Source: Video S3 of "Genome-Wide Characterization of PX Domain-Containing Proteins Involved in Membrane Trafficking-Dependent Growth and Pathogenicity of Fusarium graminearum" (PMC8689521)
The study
The authors identify the PX domain-containing proteins of this filamentous plant pathogen, tag them with GFP to see where they are in the cell, and delete their genes. They look more closely at one, the scaffold protein FgBem1, by removing its domains (SH3-1, SH3-2, PX or PB1) one at a time.

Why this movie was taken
It follows FgBem1 lacking its PX domain (FgBem1ΔPX-GFP, green) together with LifeAct-RFP (red, binds F-actin) in living hyphae during septum development. The truncated constructs were put into the FgBEM1 deletion mutant. A companion movie shows full-length FgBem1-GFP. Hyphae were grown on CM agar and filmed on a Nikon A1 confocal microscope. Four stacked panels, each labelled at its lower left: All (fluorescence over transmitted light), FITC (green), TRITC (red), Custom (green and red merged). The printed clock is in msec and runs from 0 to 1800006 (about 30 min); the methods state an image every 2 min for 24 min, so the exact interval is unsure. Scale bar 5 µm.

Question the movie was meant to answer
Where are FgBem1ΔPX-GFP and F-actin during septum development, and how does each signal change over time?

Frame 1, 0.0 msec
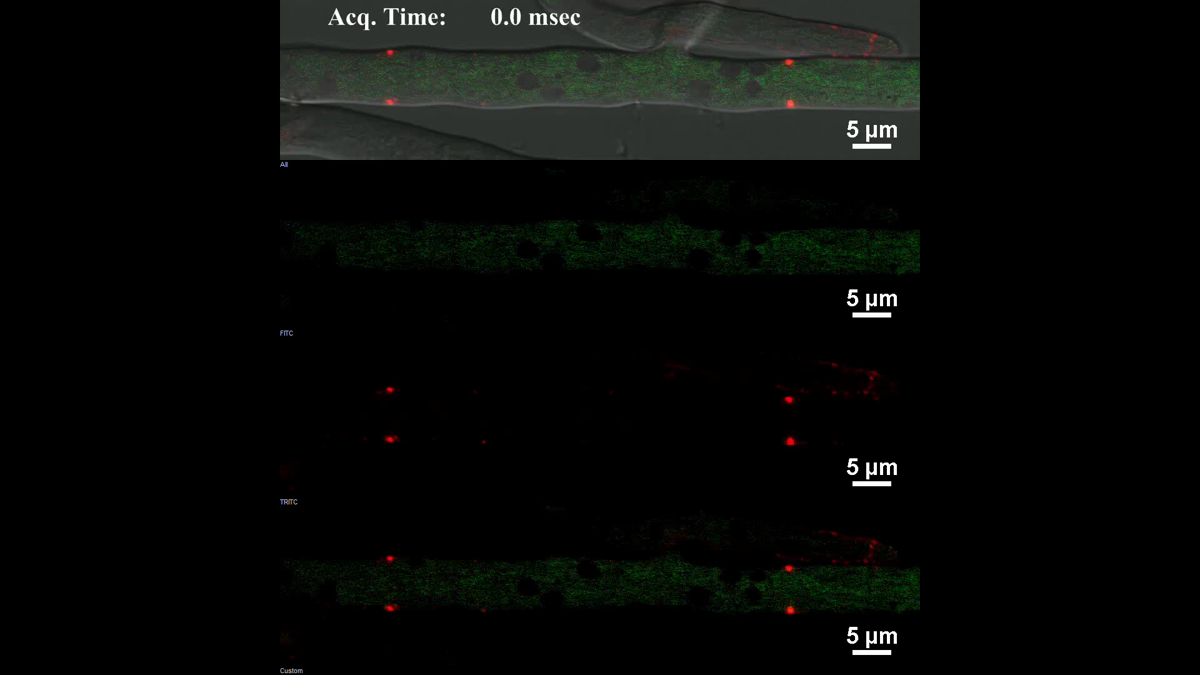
The main hypha is preparing to divide itself into compartments: F-actin has gathered into two cortical rings about 50 µm apart, each cut optically into a pair of bright LifeAct spots on opposite sides of the cell. In filamentous fungi, formins and myosin II build such a contractile actomyosin ring, which tightens while chitin and glucan synthases lay down a cross-wall behind it, usually leaving a central pore. Bem1 is a scaffold that, in yeast, holds the Cdc42 activator Cdc24 and PAK kinases together at polarity sites. Its PX domain binds phosphoinositides, so it probably helps hold the scaffold on the membrane. Here the truncated protein is the only FgBem1 present, so the film tests whether it can still reach the septum without that anchor, and whether the ring works.

Both rings still span the full hyphal width, with no cross-wall visible between the spots, so they are assembled but have barely, if at all, constricted. FgBem1ΔPX-GFP is spread through the cytoplasm, excluded from round bodies (vacuoles or nuclei), and not enriched at either ring. In the adjacent hyphal tip, LifeAct marks cortical patches set back from the apex, resembling the subapical endocytic collar known in other fungi.

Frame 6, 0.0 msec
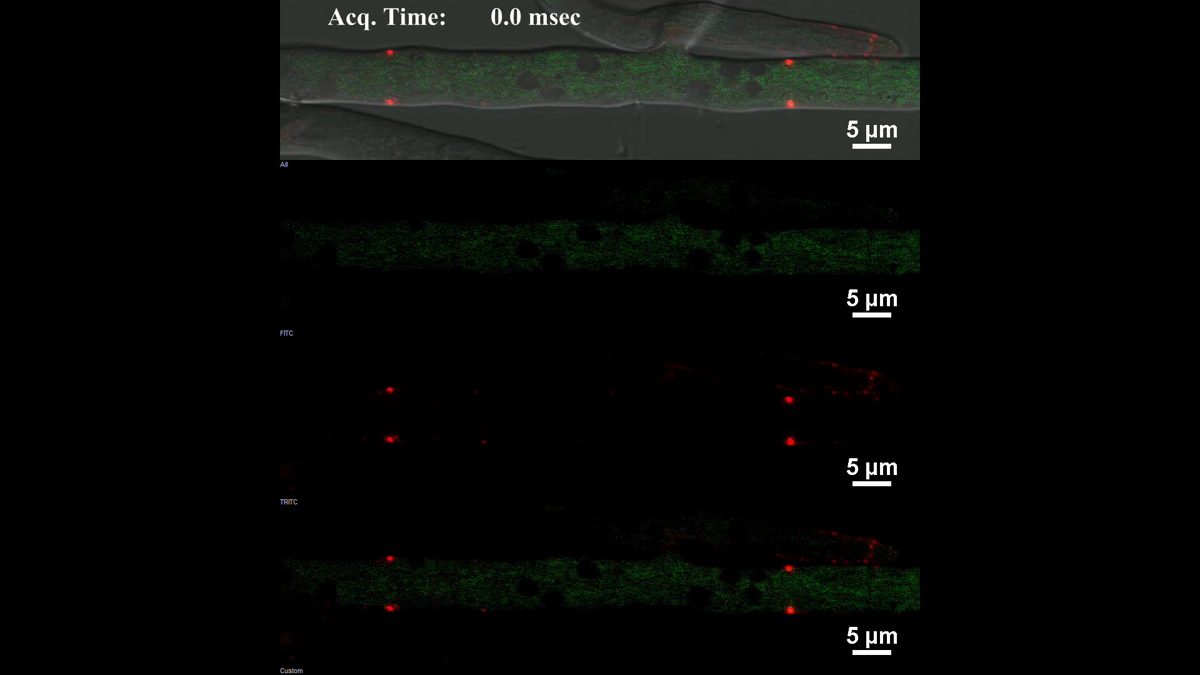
The hypha has not visibly changed, and the clock still reads 0.0 msec, so this is the same acquired time point and says nothing about how fast the rings mature or whether they are stalled. Both F-actin rings remain at the cortex at full hyphal width, and FgBem1ΔPX-GFP remains diffuse in the cytoplasm with no enrichment at either ring. This is therefore the baseline: F-actin has assembled at both sites without detectable local accumulation of the truncated scaffold. That could mean that FgBem1ΔPX cannot bind the septal membrane, or that FgBem1 normally arrives only once constriction begins; the later time points are needed to separate these.

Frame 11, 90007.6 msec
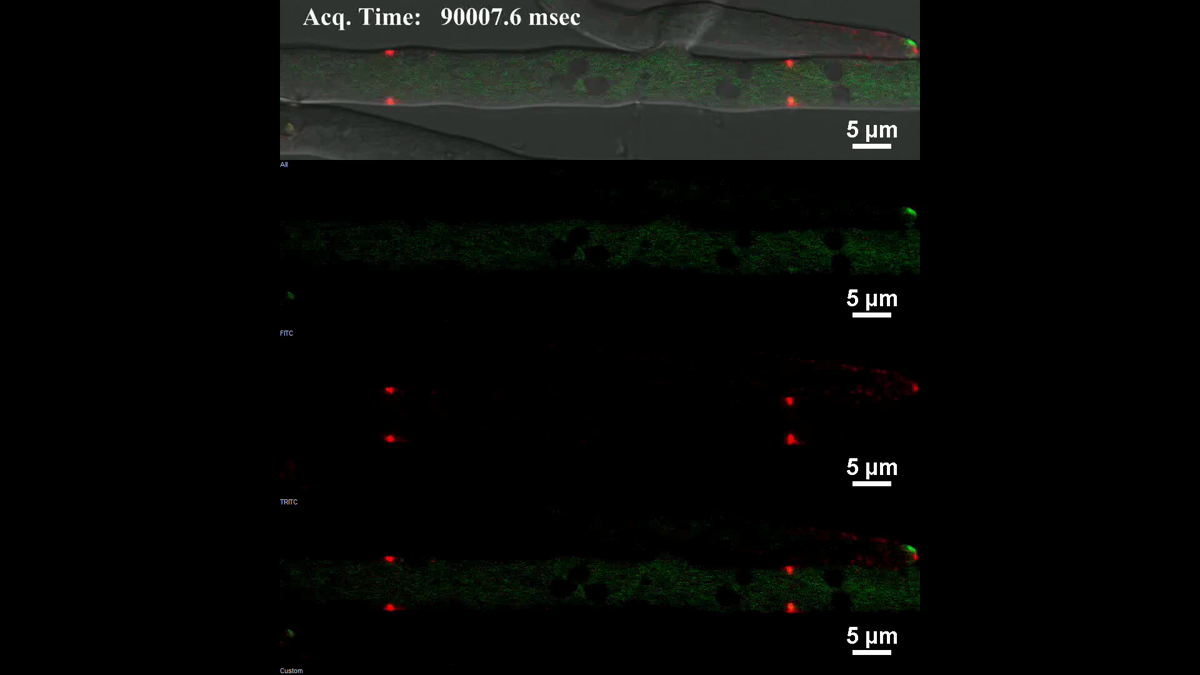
The right actomyosin ring is already starting to constrict, ahead of the left. In 90 s its LifeAct spots have come about 0.4 µm closer, both inner edges moving in while the hyphal wall stays still; the left ring has narrowed by only about 0.1 µm, too little to call. FgBem1ΔPX remains largely cytoplasmic, but a faint GFP point, barely above the surrounding texture, now lies on one edge of the right ring. It could be the first recruitment there; the left ring has none.

The truncated scaffold can still concentrate at a growing tip: FgBem1ΔPX-GFP forms a bright cap at the apex of the neighbouring hypha, which has grown about 2.5 µm. Full-length FgBem1 caps tips in the same place in the authors' companion film, so the PX domain is not strictly required for apical recruitment. Its remaining SH3 and PB1 domains probably hold it there through partners; in yeast these bind PAK and Cdc24 (PMC7409549). The apex was nearly unlabelled before, so the cap could reflect a burst of recruitment or the tip coming better into focus.

Dark organelles have shifted several micrometres and now lie beyond the right ring, consistent with cytoplasm still passing through it, although individual bodies cannot be traced across this gap.

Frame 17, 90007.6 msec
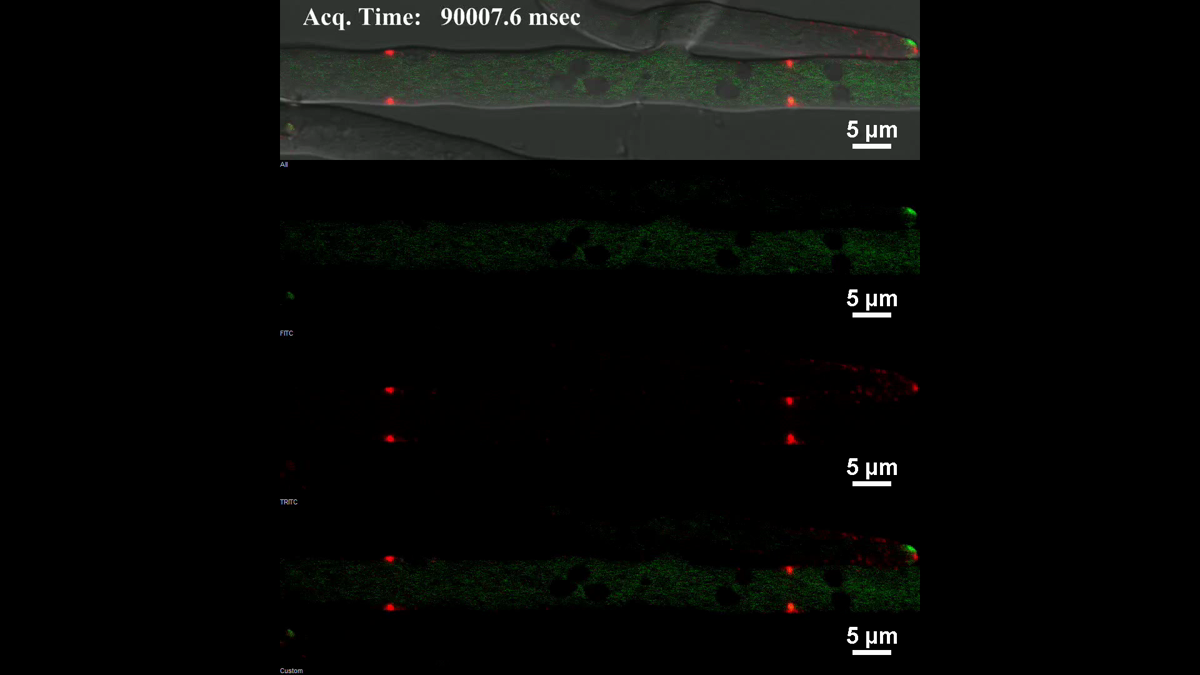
The hypha did not visibly change, and the clock still reads 90007.6 msec, so this is the same acquired time point and gives no evidence of a pause in ring closure or tip growth. It does give a reference for constriction: the F-actin spots are about 6.2 µm apart in the left ring and 4.9 µm in the right. The right pair lies slightly inside the edge of the cytoplasm, as expected if that ring has begun to close while the left has barely moved. The faint FgBem1ΔPX-GFP point on one edge of the right ring is still just above the cytoplasmic texture, and seeing it again here is not independent evidence.

At the neighbouring apex, the FgBem1ΔPX cap and the F-actin spot lie side by side with little overlap. The truncated scaffold is therefore probably held there by polarity partners at the membrane rather than by binding the actin itself, although a tip tilted through the optical section could also separate the two signals.

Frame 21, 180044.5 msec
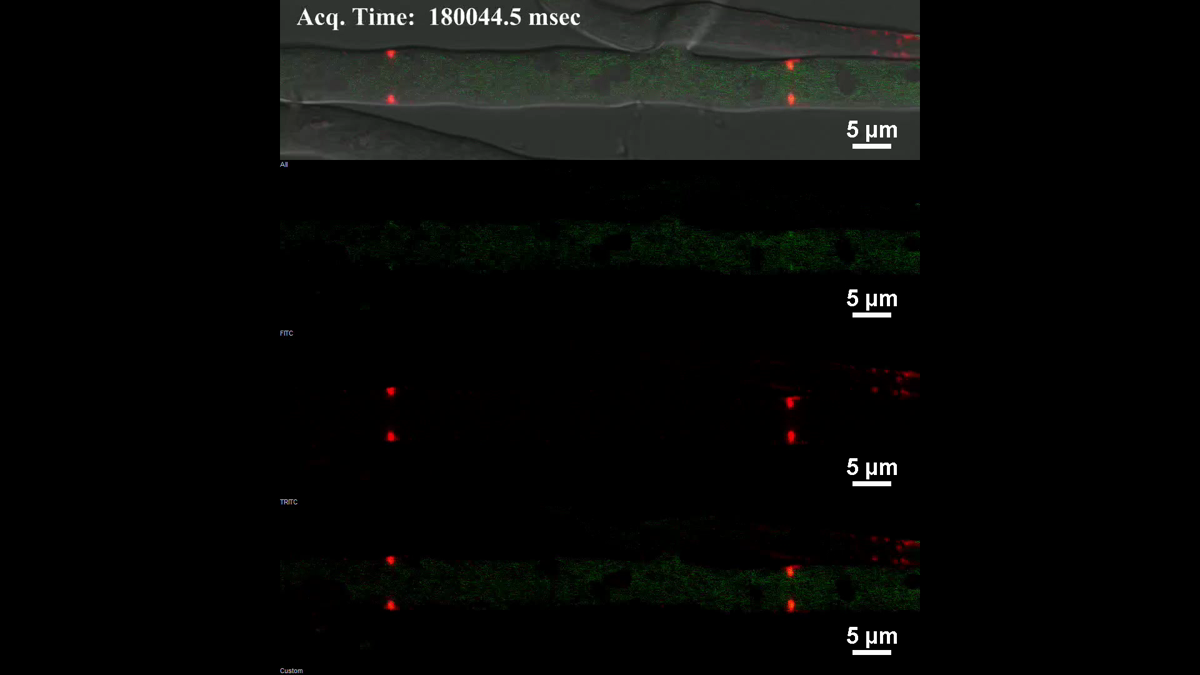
The left actomyosin ring now begins to close as the right one continues. The paired LifeAct spots have moved inward from about 6.2 to 5.8 µm apart in the left ring and from about 4.9 to 4.4 µm in the right, where the spots now stretch inward from the cortex. This fits myosin II pulling the ring in while wall synthesis begins behind it, though no cross-wall is visible yet. So F-actin can assemble and begin to constrict without FgBem1's PX domain.

FgBem1ΔPX remains mostly cytoplasmic, but faint GFP points now coincide with both edges of both rings. At the right ring a second point has joined the first; at the left they appear just as that ring starts to move. This timing suggests that the scaffold arrives with constriction, although LifeAct bleed-through could contribute.

The neighbouring hypha has kept growing and its apex has passed out of view, leaving subapical actin patches and only a trace of GFP at the boundary, so the FgBem1ΔPX cap can no longer be followed.

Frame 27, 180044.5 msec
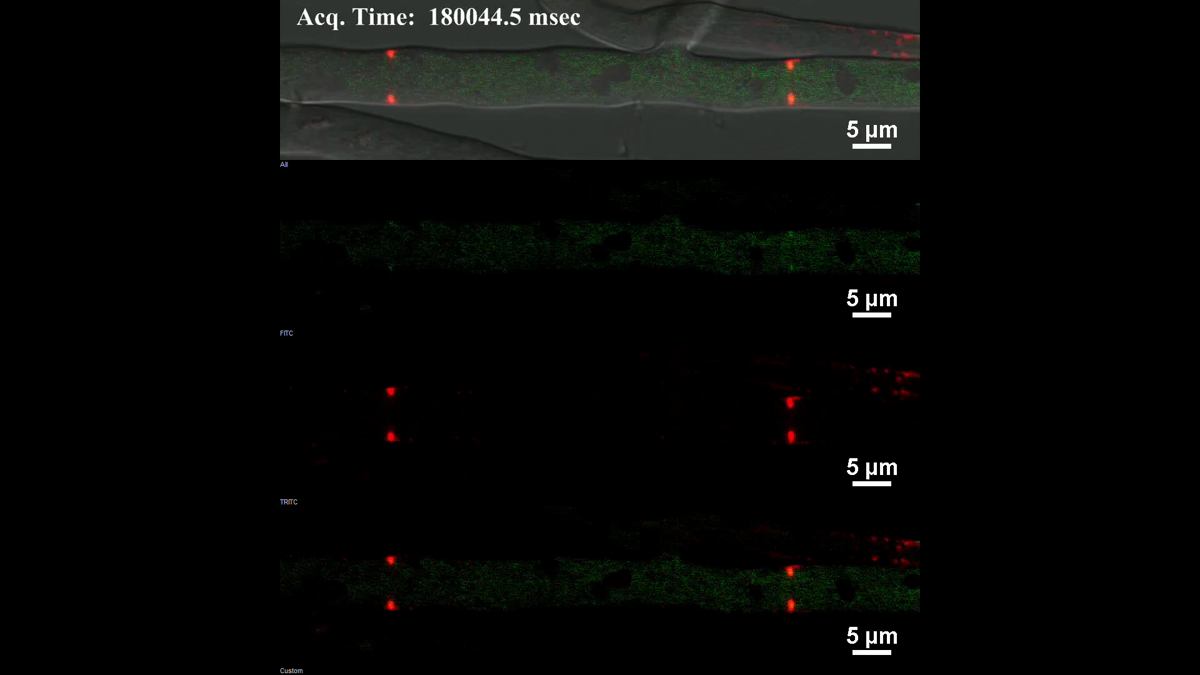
The hypha has not visibly changed, and the clock still reads 180044.5 msec. This is the same acquired time point, so it says nothing about whether ring closure has paused. Both actomyosin rings are still only slightly drawn in from the cortex, with no cross-wall visible.

The faint FgBem1ΔPX-GFP points remain at the ring edges, but seeing them again here is not independent evidence that they persist. Their placement is more informative: they fall on both edges of both rings, which makes random noise an unlikely explanation. Bleed-through is also unlikely to be the main source. The left ring was already bright in LifeAct at 0 s with no GFP at it; since then its LifeAct has risen less than twofold while clear GFP points have appeared. LifeAct saturation leaves some doubt about the true rise. A small amount of truncated scaffold has therefore probably reached the septal cortex without its PX domain, while most stays cytoplasmic. If so, the points should strengthen and move inward with the F-actin as the rings close.

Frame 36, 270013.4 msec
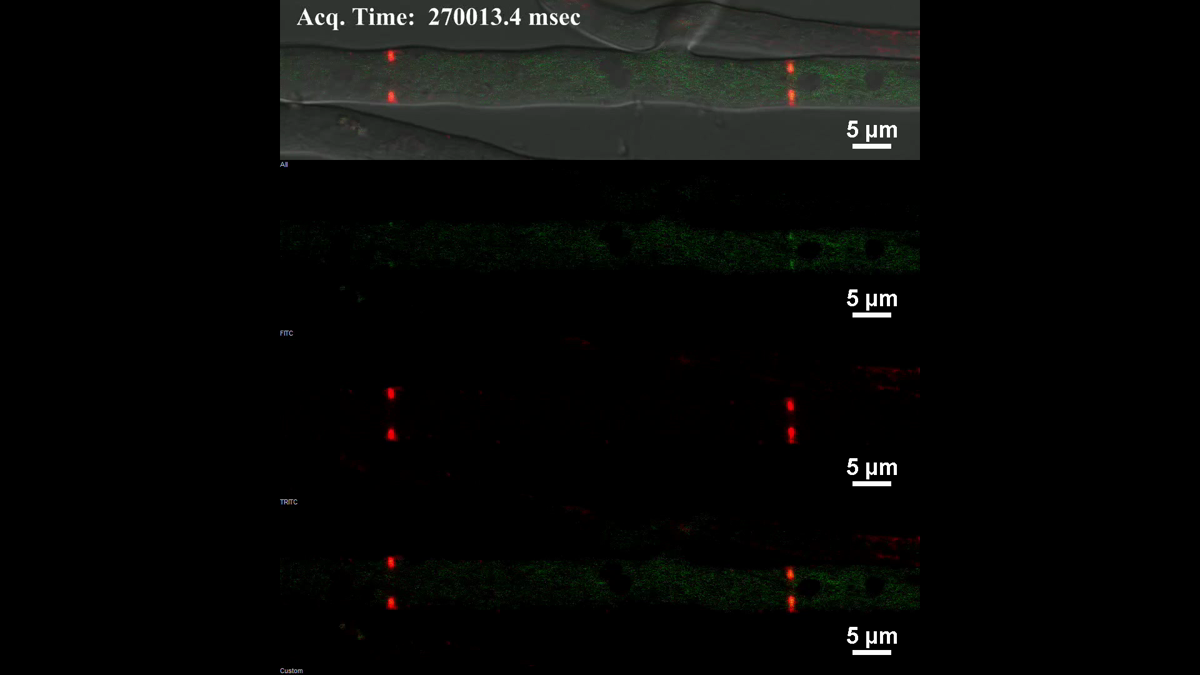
Both actomyosin rings are now clearly constricting, and the left has joined in fully. Over 90 s, the paired LifeAct spots have closed from about 5.8 to 5.2 µm apart in the left ring and from about 4.4 to 3.6 µm in the right. The right ring, which started first, remains ahead and is moving slightly faster. F-actin also trails back toward the cortex, probably along the ingrowing septal membrane, although no cross-wall is visible yet.

FgBem1ΔPX-GFP points stand out better at the right ring and remain faint at the left. At both sites they have moved inward with F-actin, so the truncated scaffold probably travels with the closing edge without its PX domain. Bleed-through would follow the actin too, so some contribution is not excluded. Most of the protein remains cytoplasmic.

In the neighbouring hypha, dimmer lengthwise streaks have replaced most of the bright actin patches, as expected if the endocytic collar advances with the tip, though a focus change could contribute.

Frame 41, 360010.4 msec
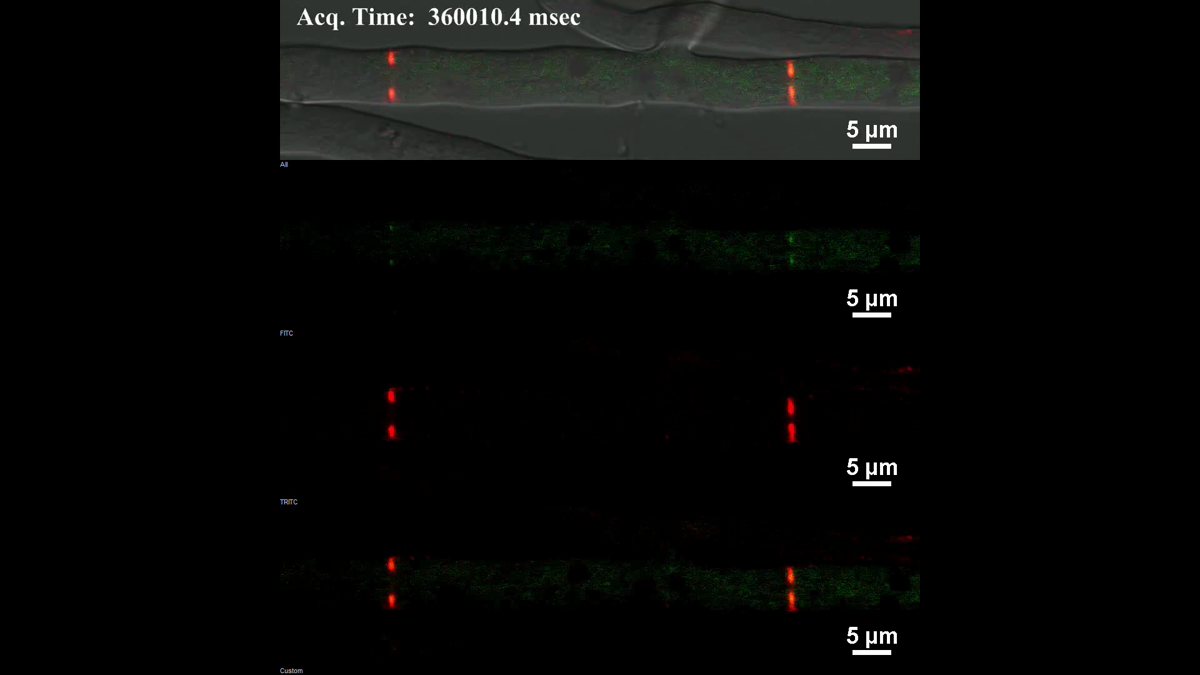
Both actomyosin rings keep constricting, and the right septum is now well advanced. Its paired LifeAct signals have lengthened into radial bars, cutting the clear gap between their inner ends from about 2 to 1 µm, while F-actin still reaches back to the cortex. This suggests that actin lines the ingrowing septal membrane as well as the closing edge, though no cross-wall is resolved. The left ring's spots remain compact and have closed from about 5.2 to 4.6 µm, much the same pace as before.

FgBem1ΔPX-GFP has moved inward at both sites. At the right, its points are about 2.7 µm apart, slightly closer than the centres of the actin bars, so the truncated scaffold probably favours the advancing edge over the actin behind it. That offset argues modestly against simple bleed-through, although LifeAct saturation could hide a matching bright core. The points persist while cytoplasmic GFP dims, perhaps through bleaching. Septal recruitment without the PX domain therefore looks more likely, but remains weak.

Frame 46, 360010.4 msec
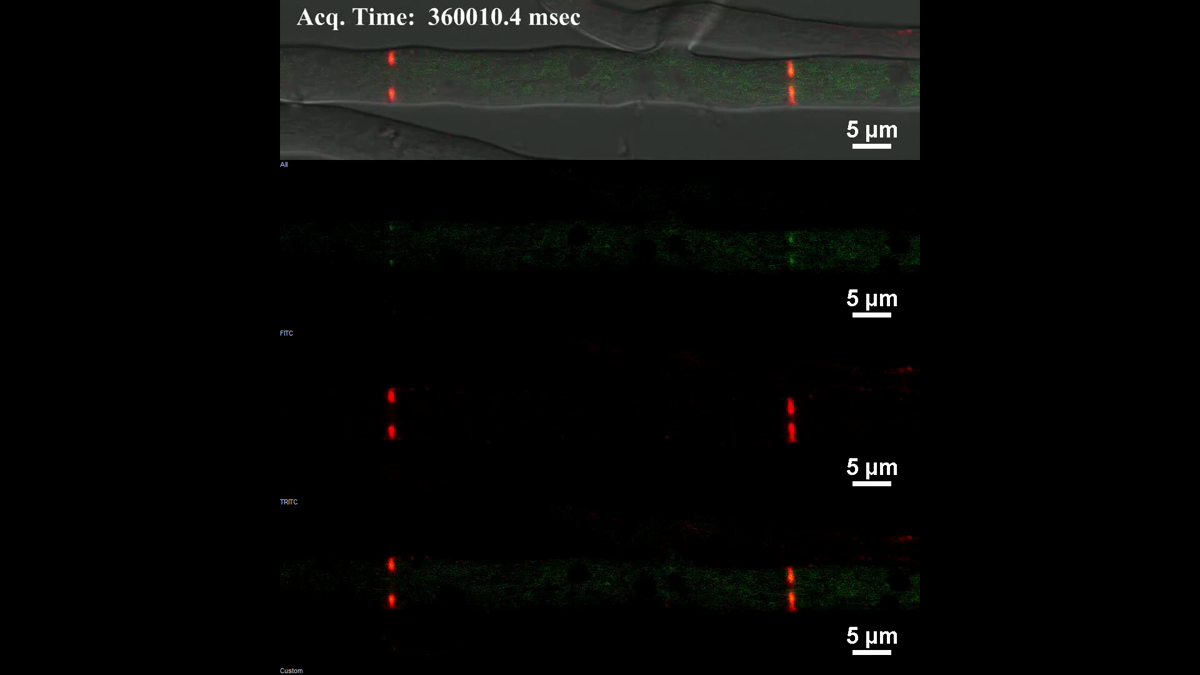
The hypha has not visibly changed, and the clock still reads 360010.4 msec. This is the same acquired time point, so it gives no evidence that either actomyosin ring has paused, and small differences in cytoplasmic GFP texture are compression.

The two rings, caught at different stages, do qualify the earlier argument about bleed-through. At the left ring, where F-actin is still compact, the FgBem1ΔPX-GFP points sit on the LifeAct spots with no resolvable offset. Only at the more advanced right septum do they lie slightly inside the centres of the actin bars. The truncated scaffold may therefore stay with the leading edge while actin extends behind it, but this rests on one ring and a shift of a few tenths of a micrometre. As closure continues, GFP should stay near the rim of the opening if it truly marks the edge, or follow the whole actin bar if it is bleed-through.

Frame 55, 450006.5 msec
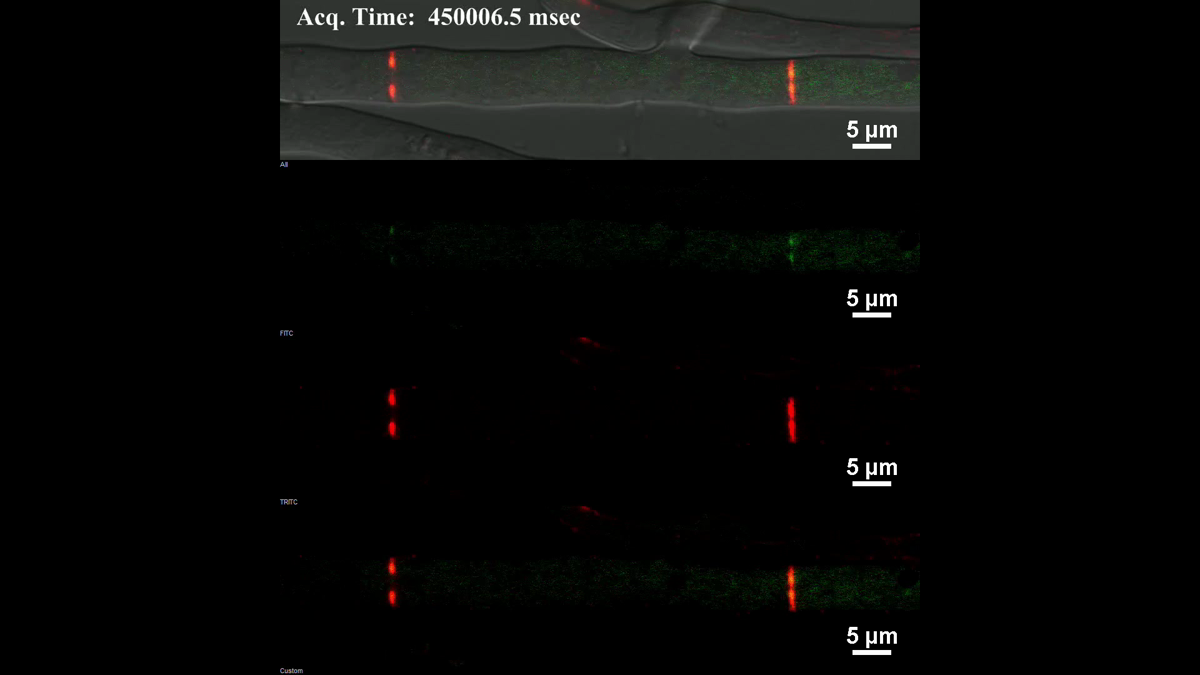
The right septum is nearing closure: its two actin bars, separated by about 1 µm at 360 s, now almost meet at a narrow central notch. F-actin therefore lines nearly the whole ingrowing septum. Any central pore left open is below what this optical section resolves. The left ring, about one or two intervals behind, keeps tightening, its LifeAct spots moving from about 4.6 to 3.9 µm apart and beginning to lengthen.

FgBem1ΔPX-GFP follows the inner rim at the right septum, where its points have closed from about 2.7 to 2.0 µm and still lie inside the centres of the actin bars. This repeats the earlier offset and favours weak recruitment to the advancing edge without the PX domain, though bleed-through is not excluded.

Cytoplasmic FgBem1ΔPX dims more between the septa than beyond the right one. Reduced exchange through the narrowing opening could preserve such a difference, but the dark organelles also lose definition, so focus drift probably contributes.

